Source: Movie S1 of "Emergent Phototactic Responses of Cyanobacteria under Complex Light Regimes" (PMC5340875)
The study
The authors illuminate the unicellular cyanobacterium Synechocystis sp. PCC6803 (Carnegie substrain) on moist agarose with LEDs of different colours, intensities and directions, and measure the motility of single cells and of whole communities.

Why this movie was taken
It shows single cells under the simplest condition, one red LED (660 nm type) shining from the top of the frame. A 1 µl drop of culture was placed on 0.4% agarose in BG-11 medium, with the LED 50 mm from the drop centre at the level of the agarose. Filming was at the centre of the 2.5 mm drop, at 30°C, after 24 h of red light. Single panel; cells are small dark bodies on grey, with no fluorescent marker described. Coloured lines overlaid in later frames appear to be computer-generated cell tracks; the paper does not explain their colours. The methods give 20× magnification and 1 frame per second for single-cell imaging, but no clock or scale bar is visible and the playback timing of this file is not stated.

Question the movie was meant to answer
How do individual cells move on the surface under light from one side, and does their movement have any relation to the light direction?

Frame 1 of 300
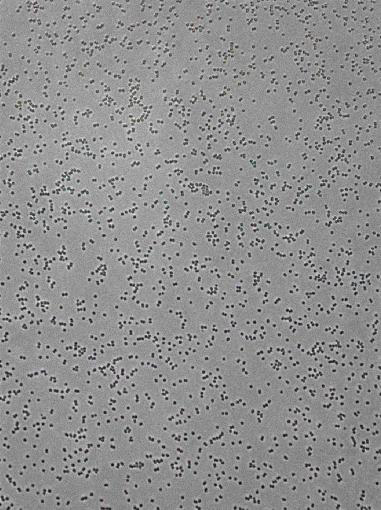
This is a sparse community of *Synechocystis* on moist agarose, each cell able to crawl by itself. From other work, these spherical cyanobacteria have no flagella. They extend type IV pili, which stick to the surface or to a neighbour, and motor ATPases retract them, pulling the cell along in short, jerky steps. Secreted polysaccharide eases movement and can couple cells. Photoreceptors and chemotaxis-like signalling are thought to bias which side of the cell uses its pili; each cell also acts as a microlens, focusing light onto its far side, so even a round bacterium could sense direction. Red light additionally drives photosynthesis, which helps power the motors. With a single red source beyond the top of the field, the experiment asks whether individual steps are biased toward it or merely random.

After 24 h of red light, the cells at the drop centre still lie as singles, pairs, short chains and small loose clusters separated by bare agarose. The pairs are probably a mix of dividing cells and daughters or neighbours in contact, perhaps held by pili or polysaccharide. No dense front or finger toward the light has formed here, but one still frame cannot tell whether cells are moving, or which way.

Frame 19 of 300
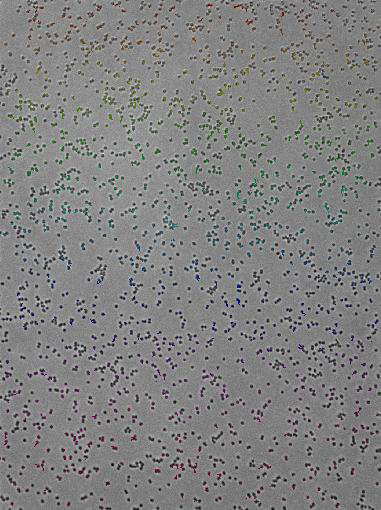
A minority of cells is now crawling over the agarose, while most of their neighbours stay where they were. Roughly one cell in nine has moved at least half its own diameter since the first frame, and only about one in a hundred has moved a full diameter; the farthest has gone about one and a half. Most overlaid tracks are therefore still compact knots about a cell across. Clusters and chains largely keep their arrangement, so nothing is carrying the whole population along, as fluid flow would. The uneven movement fits pilus-driven crawling, in which a cell advances only when its retracting pili outpull its adhesion to the surface and neighbours. The still cells may have few active pili, be held by contacts, or be pausing.

Among the cells that moved, about three times as many went toward the lamp as away from it, with nearly as many going sideways. No single track is long enough to show this by eye, but the cells together already lean toward the light. The brief stretching of all cells together early on is frame blur, not movement, and the smallest knots may be tracking jitter.

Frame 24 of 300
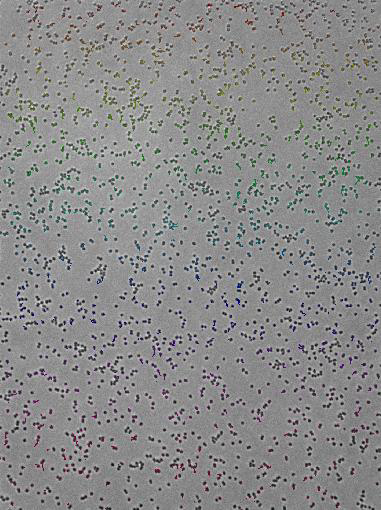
The community hardly rearranges over these few frames: most cells hold position, and pairs, chains and loose clusters keep the same neighbours. The already mobile minority adds only small displacements, with a few tracks mid-field lengthening slightly or thickening into a tangle, while many others remain knots about a cell wide.

Short, uneven gains like these are what pilus-driven crawling would give, since each retraction probably moves a cell by only a fraction of its diameter before an attachment slips or an opposing pilus pulls it back. Knotted tracks could then come from a tug-of-war between pili on different sides, although tracking jitter would look similar. Stable contacts between neighbours suggest adhesion often resists these pulls, but the pili and polysaccharide themselves are not visible.

The small gains show no common heading toward the lamp. With so few steps, this does not rule out a weak phototactic bias, which would emerge only as steps accumulate.

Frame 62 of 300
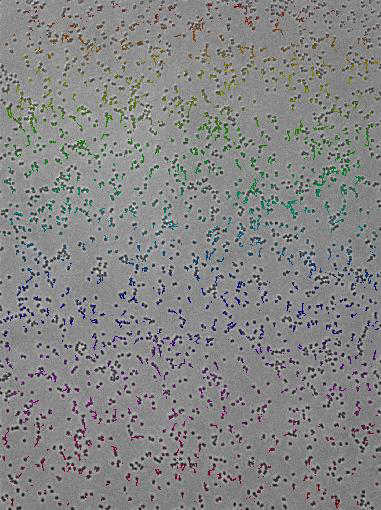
Crawling now shows in many more cells across the whole field, so the early split between a mobile minority and still neighbours partly reflected how little time had passed. Over these 38 frames nearly a third of the cells moved at least half a diameter, and the farthest travellers have covered about three diameters since the start. The gains build up gradually and unevenly: bent or branched-looking tracks sit beside cells that have barely moved, as expected if each cell runs its own pili and pauses or slips independently. About a fifth of touching neighbours have moved apart while the rest persist, yet cells with close neighbours moved as far as isolated ones, so contacts do not visibly hold cells back at this density.

Many of the longer tracks run roughly along the lamp axis, and the cells' own displacements give them a direction: about three times as many moved toward the lamp as away from it, with many others going sideways. Light direction is therefore already shaping the movement, because equal chances of going toward and away would not give this excess. Independent paths, the many sideways and backward movers, and the lack of an advancing front fit a bias on individual steps better than collective migration.

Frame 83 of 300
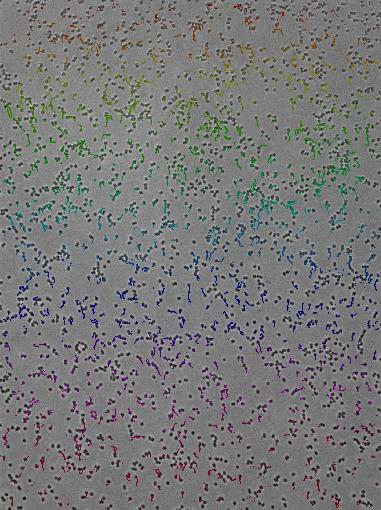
Crawling continues cell by cell, and a few cells now make persistent runs instead of jittering in place. The clearest is just below mid-field, where a nearly straight line several cell diameters long forms. It is the work of two cells in file: the rear cell crawls about two diameters toward the lamp, while the one ahead advances about one, until the rear cell's path joins the tail left by the front one. Both travelled toward the light.

Such straight runs suggest that pili keep pulling on one side of the cell for many retractions, so successive steps add up instead of cancelling. In other work the pilus extension motor PilB1 gathers on the side facing the direction of travel [PMC7690835], which could hold that polarity; the motor is not visible here.

The runs belong to a wider lean. Of the cells that moved at least half a diameter in this interval, about twice as many went toward the lamp as away, and as many went sideways as toward it. Most neighbours gain little, and compact clusters mostly persist. Since nearby cells share the same illumination, their differences probably reflect pilus activity or adhesion.

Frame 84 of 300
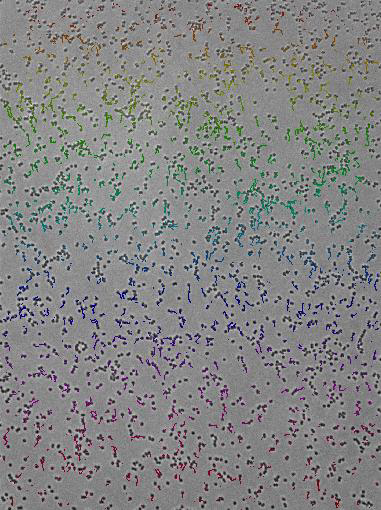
The cells make no resolvable advance in this single-frame step: singles, pairs and clusters keep their places and neighbours, and the slightly crisper cells and tracks reflect image quality, not movement. This fits slow pilus-driven crawling, where displacement becomes visible only after many retractions, and it shows no sudden drift carrying the community.

The accumulated paths are still informative. Between the lamp side and mid-field, several isolated cells sit at the lamp-side end of a short, fairly straight tail, so their net travel so far was toward the light. This matches the lean of the population as a whole, probably from pili being used more often on the side facing the lamp. Nearby, a loose group of cells has almost no tracks, and others have tangled ones. A missing track does not mean a resting cell, however: cells with no line beside them have lately been moving nearly as far as marked ones, so most are simply not followed by the overlay.

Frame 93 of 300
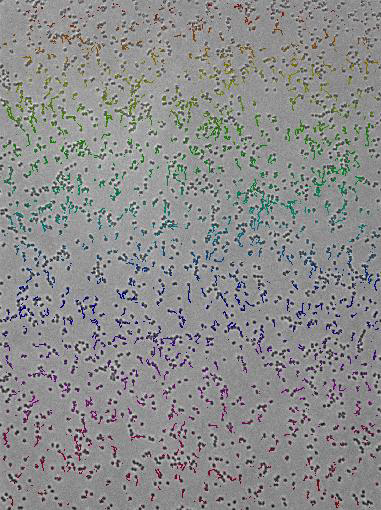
The community keeps crawling slowly. Over these nine frames most singles, pairs and clusters keep their places and neighbours; the typical cell moves well under a tenth of its diameter, and only about one in twenty-five moves half a diameter. The slight overall brightening is a change in image exposure, not a cell response.

This small gain is about what slow pilus-driven crawling would allow. In other work gliding *Synechocystis* is credited with 0.3 to 1 micrometre per second [PMC5736714], and single-cell tracking on agarose counted cells averaging between 0.05 and 0.4 as motile [PMC4758948]. For cells about 2 micrometres wide, even the faster tenth here advances only some 0.06 micrometre per frame, so if frames are about a second apart this is a slow community. Frequent pauses and opposing pili would do that, though the file's timing is unstated.

The loose group between the lamp side and mid-field still has almost no tracks. These cells need not be resting: elsewhere on the lamp side, cells without tracks move nearly as far as those with them, so the overlay has probably just not followed this group. The interval is too short to add much about phototactic bias.

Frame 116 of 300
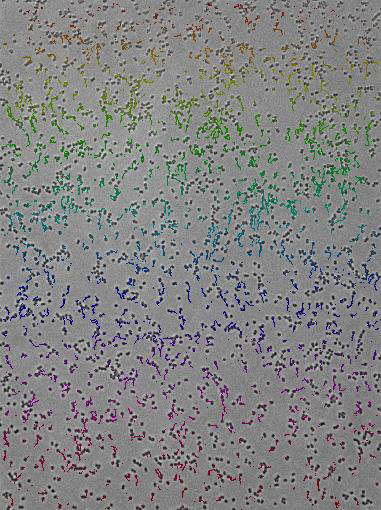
Crawling cells keep adding small displacements over these 23 frames, mostly along the lamp axis and mostly toward the lamp: among cells that moved at least half a diameter, more than three times as many went toward the light as away, with many others going sideways. Between the lamp side and mid-field, several neighbouring cells have drawn out roughly parallel tails, and each sits at the lamp-side end of its own. The gains arrive gradually, typically a fraction of a cell diameter, with no sudden shift of the whole field.

Parallel paths with the same heading are better explained by a shared cue than by each cell's random polarity, so light is probably biasing which side's pilus retractions succeed. Alignment by itself can mislead, though. The longer axial path below mid-field was drawn by several cells, including two former neighbours that parted, one crawling toward the lamp and the other about two diameters away from it. The bias thus tilts the odds of each step instead of dictating it.

Cells without tracks between the lamp side and mid-field moved about as much as the marked ones, so the blank patches reflect which cells the overlay follows and are not resting groups.

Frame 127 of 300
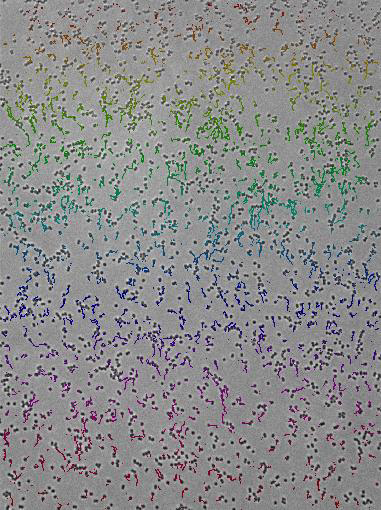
The community barely rearranges over these eleven frames. Singles, pairs and clusters keep their neighbours, and about one cell in twenty moves half a diameter, with only a slight excess toward the lamp. Crawling therefore remains slow and intermittent, and an interval this short shows the light-directed bias only faintly.

The accumulated paths do show that axial tracks occur both near the lamp side and far from it, mixed with sideways and tangled ones, so the bias is not confined to one end of the field. With the lamp about 50 mm away, brightness should differ little across this small field. Cells probably read light direction, for example through the microlens focus, instead of climbing a brightness gradient: in other work single cells ignored a projected light gradient but headed toward a lamp shining from one side [PMC4758948]. The graded track colouring follows distance from the lamp, so it probably labels position and not cell state.

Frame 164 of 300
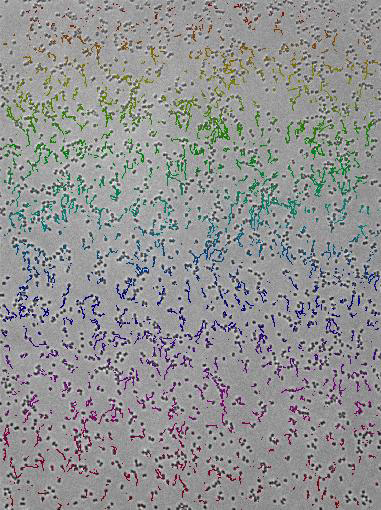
Crawling continues as slow, independent displacements everywhere in the field. Over these 37 frames nearly a third of the cells move at least half a diameter and about one in seventeen a full diameter, with the lamp side slightly more active than the far end. Among those movers, about three times as many go toward the lamp as away, and a large share goes sideways. Meanwhile the long axial path below mid-field barely grows, so the cells that drew it have mostly paused or gone unfollowed.

This turnover suggests that a cell's motility is intermittent: pilus pulling probably favours one side for a while, then stalls or is balanced by opposing pulls. A loose chain of cells beyond mid-field also changes shape without dispersing, consistent with neighbours tugging on one another through flexible contacts.

The mixed headings fit a probabilistic phototactic bias. No front forms and many cells go the wrong way, but averaged over all cells the population does shift toward the lamp, by only about a tenth of a cell diameter in this interval.

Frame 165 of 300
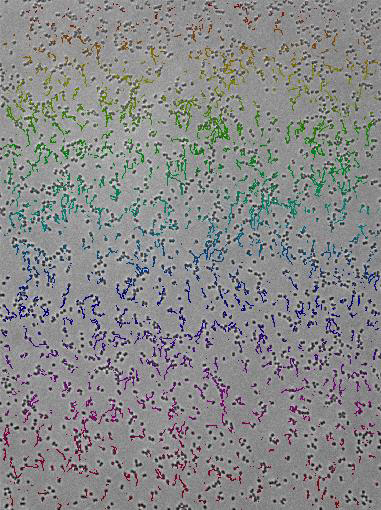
The cells make no resolvable advance in this one-frame step: singles, pairs and the loose chain beyond mid-field keep their places and neighbours, as expected if one pilus retraction moves a cell only a small fraction of its diameter.

The accumulated paths add some evidence on direction. Around and just beyond mid-field, several fairly straight axial tracks have a cell at their lamp-side end, so the net travel toward the light seen closer to the lamp occurs here too. A neighbouring path curls into a hook, but several cells drew it, each along its own stretch, so it is not one cell turning around. Cells do lose their heading, only more gradually: those that stay mobile mostly repeat their direction over some 20 frames, while by 80 frames about a third point more backward than forward relative to their earlier run. Under steady illumination, this suggests that the side with active pili is not locked toward the lamp, and that the bias is repeatedly overridden by chance, slipping attachments or tugs from neighbours.

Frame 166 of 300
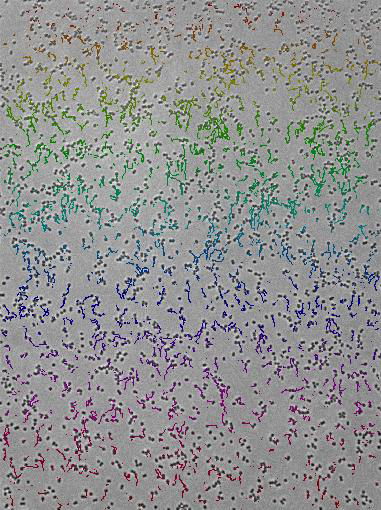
The cells make no resolvable advance in this one-frame step. Singles, pairs and clusters keep their places and neighbours, the tracks gain no clear length, and the slight change in cell contrast is imaging flicker. Any pilus retractions in this interval moved cells by less than can be seen here, again with no drift carrying the community.

The accumulated paths between the lamp side and mid-field show how local the response is. A few adjacent cells have left nearly parallel axial tracks several cell diameters long, while a track beside them runs sideways and nearby cells have little or no track. Neighbours this close receive almost the same light, so the contrast probably comes from differences in pilus activity, adhesion or contacts, although some trackless cells may simply be untracked. This fits a light bias acting on each cell's own steps, but this interval adds no new evidence for its direction.

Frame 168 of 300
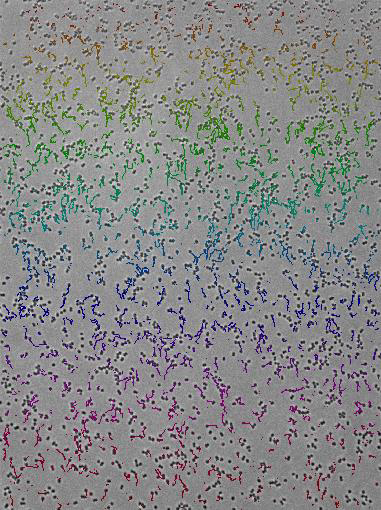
The cells make no resolvable advance over these two frames. Singles, pairs and clusters keep their places and neighbours, and no track gains clear length, so any pilus retractions moved cells by less than can be seen here. Nothing in this interval adds evidence for or against a light-directed bias.

The accumulated paths between the lamp side and mid-field do show where tracks crowd together. In one patch several overlap in a dense tangle, while parallel axial paths lie a few cell diameters away. Overlap could mean that cells reused ground already crossed by others: in other work, secreted polysaccharide left on the surface eases later movement. Here no such material is visible, and chance crossings, repeated tugs between neighbours or tracker identity swaps could produce the same tangle. The branched paths are therefore weaker evidence about any single cell's heading than the isolated, straight ones.

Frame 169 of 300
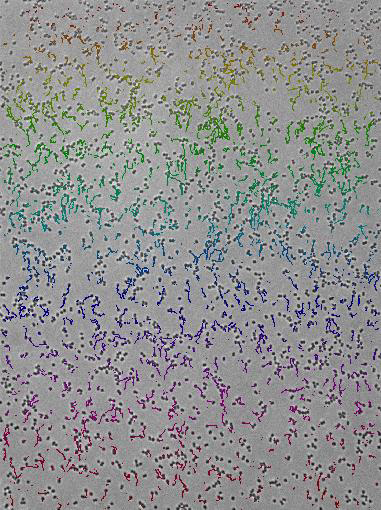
The cells make no resolvable advance in this one-frame step. Singles, pairs and clusters between the lamp side and mid-field keep their places and neighbours, and no track gains clear length, so the interval says nothing new about a light-directed bias.

The unchanged pairs do help separate crawling from growth. Many cells sit as doublets, some probably still dividing, and none visibly separates here. In other work *Synechocystis* takes many hours to double, so if frames are about a second apart, the whole movie spans only minutes, too short for growth to push cells several diameters. The longer tracks accumulated so far are therefore better explained by active pilus pulling, although the file's timing is unstated. A doublet would have two cells' pili acting on one body, which could make it slower or more erratic than a single cell, but this step is too short to compare them.

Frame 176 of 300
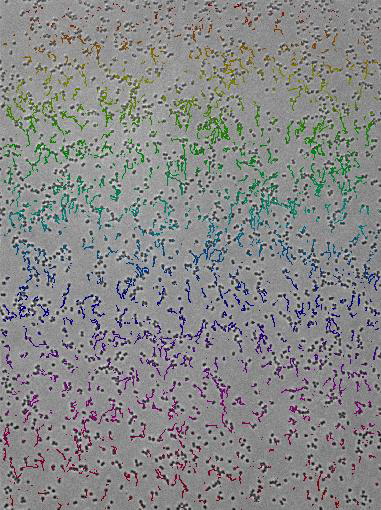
Crawling stays below what can be clearly resolved for nearly every cell over these seven frames. Singles, pairs and clusters around mid-field keep their places and neighbours, and the slight darkening of the field is an exposure change. At most, one isolated cell in the sparse ground near mid-field seems to add a small sideways tip to its track, which is too little to bear on a light-directed bias.

The small movements that do occur show no sign that crowding is a brake: cells well separated from others gain no more than those in clusters, about a twentieth of a diameter in both cases. With no neighbour to hold them, the slow isolated cells probably have pili that are inactive, slipping, or pulling against each other, or surface adhesion resists the pull. The long tracks therefore probably reflect occasional productive bouts among many ineffective retractions, though the interval may simply be too short to catch slow, steady movement.

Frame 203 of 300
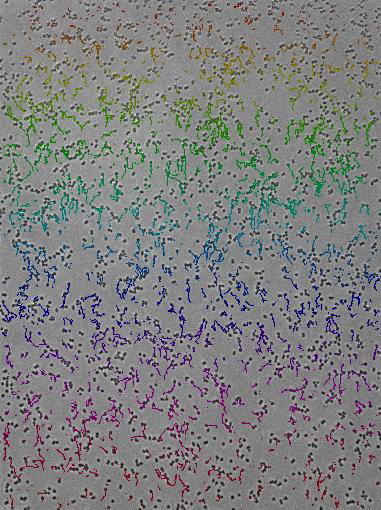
Crawling continues at the same slow, uneven pace. Over these 27 frames about a fifth of the cells move at least half a diameter, few of them more than one, while most singles, pairs and clusters keep their places and neighbours. The near-stillness of the previous interval therefore reflected its shortness.

Between the lamp side and mid-field, some of the cells behind the prominent parallel axial tracks add little, while other cells there and farther from the lamp lengthen theirs, some axially and others obliquely. A past run toward the lamp thus does not guarantee continued progress under unchanged light. Pilus pulling probably loses its one-sidedness, or adhesion stalls the cell, although a lost track would look the same. Thickening could mean that cells step back and forth over the same ground as opposing pili alternate, but tracking jitter is also possible.

The gains are small and mixed, yet they strengthen the case for phototactic bias: among the cells that moved, about three times as many went toward the lamp as away from it, in parts of the field near the lamp and far from it alike.

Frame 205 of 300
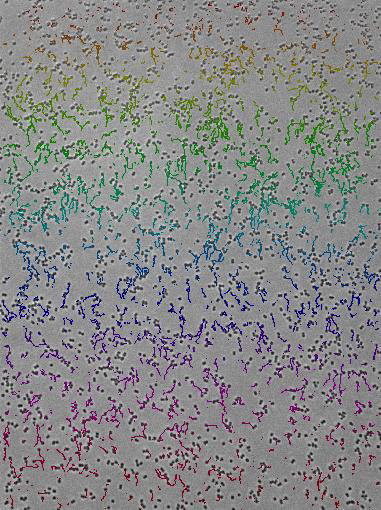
The cells make no resolvable advance over these two frames. Singles, pairs and clusters keep their places and neighbours and no track clearly lengthens, so any pilus retractions moved cells by less than can be seen here, and the interval says nothing new about a light-directed bias.

The accumulated paths between the lamp side and mid-field do show how headings change. Beside straight axial tracks, one path turns through nearly right-angled corners instead of curving smoothly. Its first corner is a real turn: one cell left a group of three, crawled about a diameter away from the lamp, stopped, and then went sideways. At the next corner it met a cell coming the other way, and one of the two went on toward the lamp, so which cell made that turn is uncertain. A round cell with pili on several sides could turn this way: when an attachment lets go or retractions on another side win, the cell is pulled in a new direction without having to rotate its body. In other work pili surround the whole *Synechocystis* cell and the extension motor relocates to the new front [PMC7690835]. Such switching would let light act by changing how often each side wins.

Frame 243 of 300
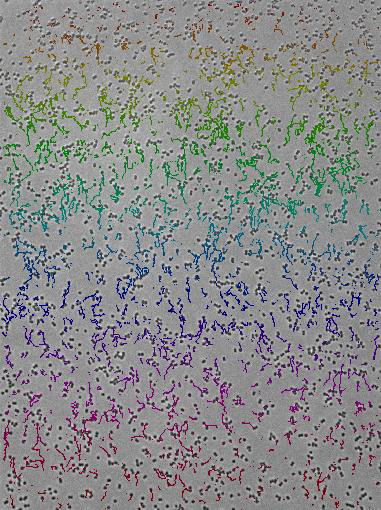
The cells keep crawling at an undiminished pace over these 38 frames. More than a quarter of them move at least half a diameter and about one in twenty-five a full diameter, much as in equally long stretches early on, and new track is added throughout the field. The long axial tracks, the tangle and the hooked path around mid-field keep nearly the same shape, but that only shows that the cells which drew them have paused or are no longer followed, while other cells extend paths elsewhere. About a fifth of touching neighbours move apart.

Movement is still tied to the lamp. Among the cells that moved, more than three times as many went toward it as away, with many going sideways. The fastest, between the lamp side and mid-field, crawled more than two diameters almost straight toward the light. Old tracks that stop lengthening beside fresh ones fit intermittent pilus pulling, in which each cell has its own productive bouts: opposing pili, or adhesion that outlasts each retraction, can stall one cell while its neighbour, under the same light, runs.

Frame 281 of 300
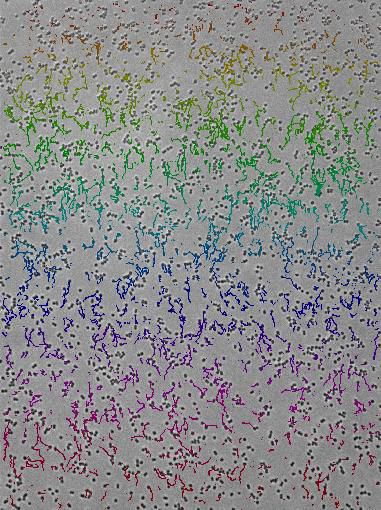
Crawling goes on without a halt. Over these 38 frames more than a quarter of the cells again move at least half a diameter, and the fastest cover about two diameters. Beyond mid-field, several paths lengthen, and the loose, trackless group farther from the lamp spreads out: a tight chain opens as its cells separate by a diameter or more. Those cells carry no lines, yet as a class such unmarked cells move at least as far as marked ones, so they are motile and merely not followed. The older axial tracks and the hooked path hold nearly the same shape because their cells have paused or dropped out of the tracking.

Direction is unchanged too: among the movers about three times as many go toward the lamp as away, with many sideways. Since some cells stop while others start, no shared cause such as drying or falling energy supply is needed. Each cell probably runs its own pili, and after more than 200 frames under the same lamp the population neither speeds up nor tires, and still forms no front.

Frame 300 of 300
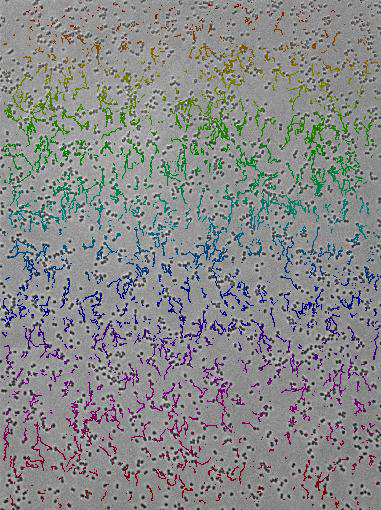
The cells are still crawling as the movie ends. Over these 19 frames about one in nine moves at least half a diameter, the same share as in the first 19 frames, and new track keeps appearing at an undiminished rate. In the loose, trackless group beyond mid-field a few cells shift by a fraction of a diameter, as much as marked cells do. The excess toward the lamp is weak in this interval, with only slightly more movers going toward it than away, so the bias shows reliably only when more steps are added up.

Over the whole movie, cells crawled individually, slowly and unevenly. Those that could be followed from start to end typically finished about one and a half diameters from where they began, the farthest more than five. Of those displaced by over a diameter, more than half finished in the quadrant facing the lamp, about a third sideways and about one in eight away. The early groupings are largely dissolved: neighbours touching at the start had mostly parted. That fits a light bias on each cell's pilus activity, with adhesion and chance often overriding it. A control without directional light is still needed to attribute the heading to the lamp alone.

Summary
*Synechocystis* cells crawl singly on agarose. From other work, they extend, attach and retract type IV pili, while light sensing influences which side of the cell pulls. Adhesion and opposing pili resist that pull.

At frame 1 about 1,800 cells lay as singles, pairs, chains and loose clusters. By frame 19 about one in nine had moved at least half a diameter, and by frame 62 crawling was widespread. From then on the pace hardly changed: in every stretch of 37 or 38 frames examined (24–62, 127–164, 205–243, 243–281) more than a quarter of the cells moved half a diameter or more, and the last 19 frames were as active as the first 19. Intervals of one to nine frames look still only because crawling is slow. Some old paths stopped growing while other cells started new ones. Neighbours mostly parted by the end, and no dense front formed. File timing is unstated, so I give frame numbers only.

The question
The movie answers both parts. Cells move individually, slowly and intermittently. Over frames 1–300 a typical followed cell ended about one and a half diameters from its start, and the farthest more than five. A moving cell mostly keeps its heading for about 20 frames and largely forgets it over about 80.

The movement is clearly related to light direction. In nearly every longer interval two to more than three times as many movers went toward the lamp as away, near the lamp and far from it; in the last 19 frames the excess was slight. Of 285 cells displaced by more than a diameter over the movie, 159 finished in the quadrant toward the lamp, 34 away and 92 sideways. This is a biased walk, not steady steering, as models of this organism assume [PMC3763999]; another study saw motile cells head directly for a lamp [PMC4758948]. The cause is less certain than the heading: there is no control here without directional light.

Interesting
1. Neighbours under nearly identical light differ strongly. Of 493 cells followed through six successive 40-frame windows, about a quarter never moved half a diameter in any window, while a few moved in five or six. Cells active in the first half tended to stay active in the second. This probably reflects differing pilus activity or adhesion. I am fairly sure the difference is real; missing tracks do not explain it, because unmarked cells moved as far as marked ones. Test: label pili on live cells and compare pilus number and retraction with speed.

2. Cells change heading under steady light, sometimes through sharp corners (one cell, seen by frame 205), perhaps because the pulling side switches without the cell turning. Hooked or long axial paths can mislead, since several cells may have drawn them, even in opposite directions (frames 116, 165). Test: film isolated cells at higher magnification with labelled pili or PilB1, and compare photoreceptor mutants.

3. Close neighbours neither hold cells back nor speed them up: crowded and isolated cells moved equally far. In other work motion later becomes density-dependent, and secreted polysaccharide eases it [PMC5736714]. This sparse drop centre may be below that density. I am moderately sure, because few cells here had many neighbours. Test: repeat at higher density and with secretion mutants.

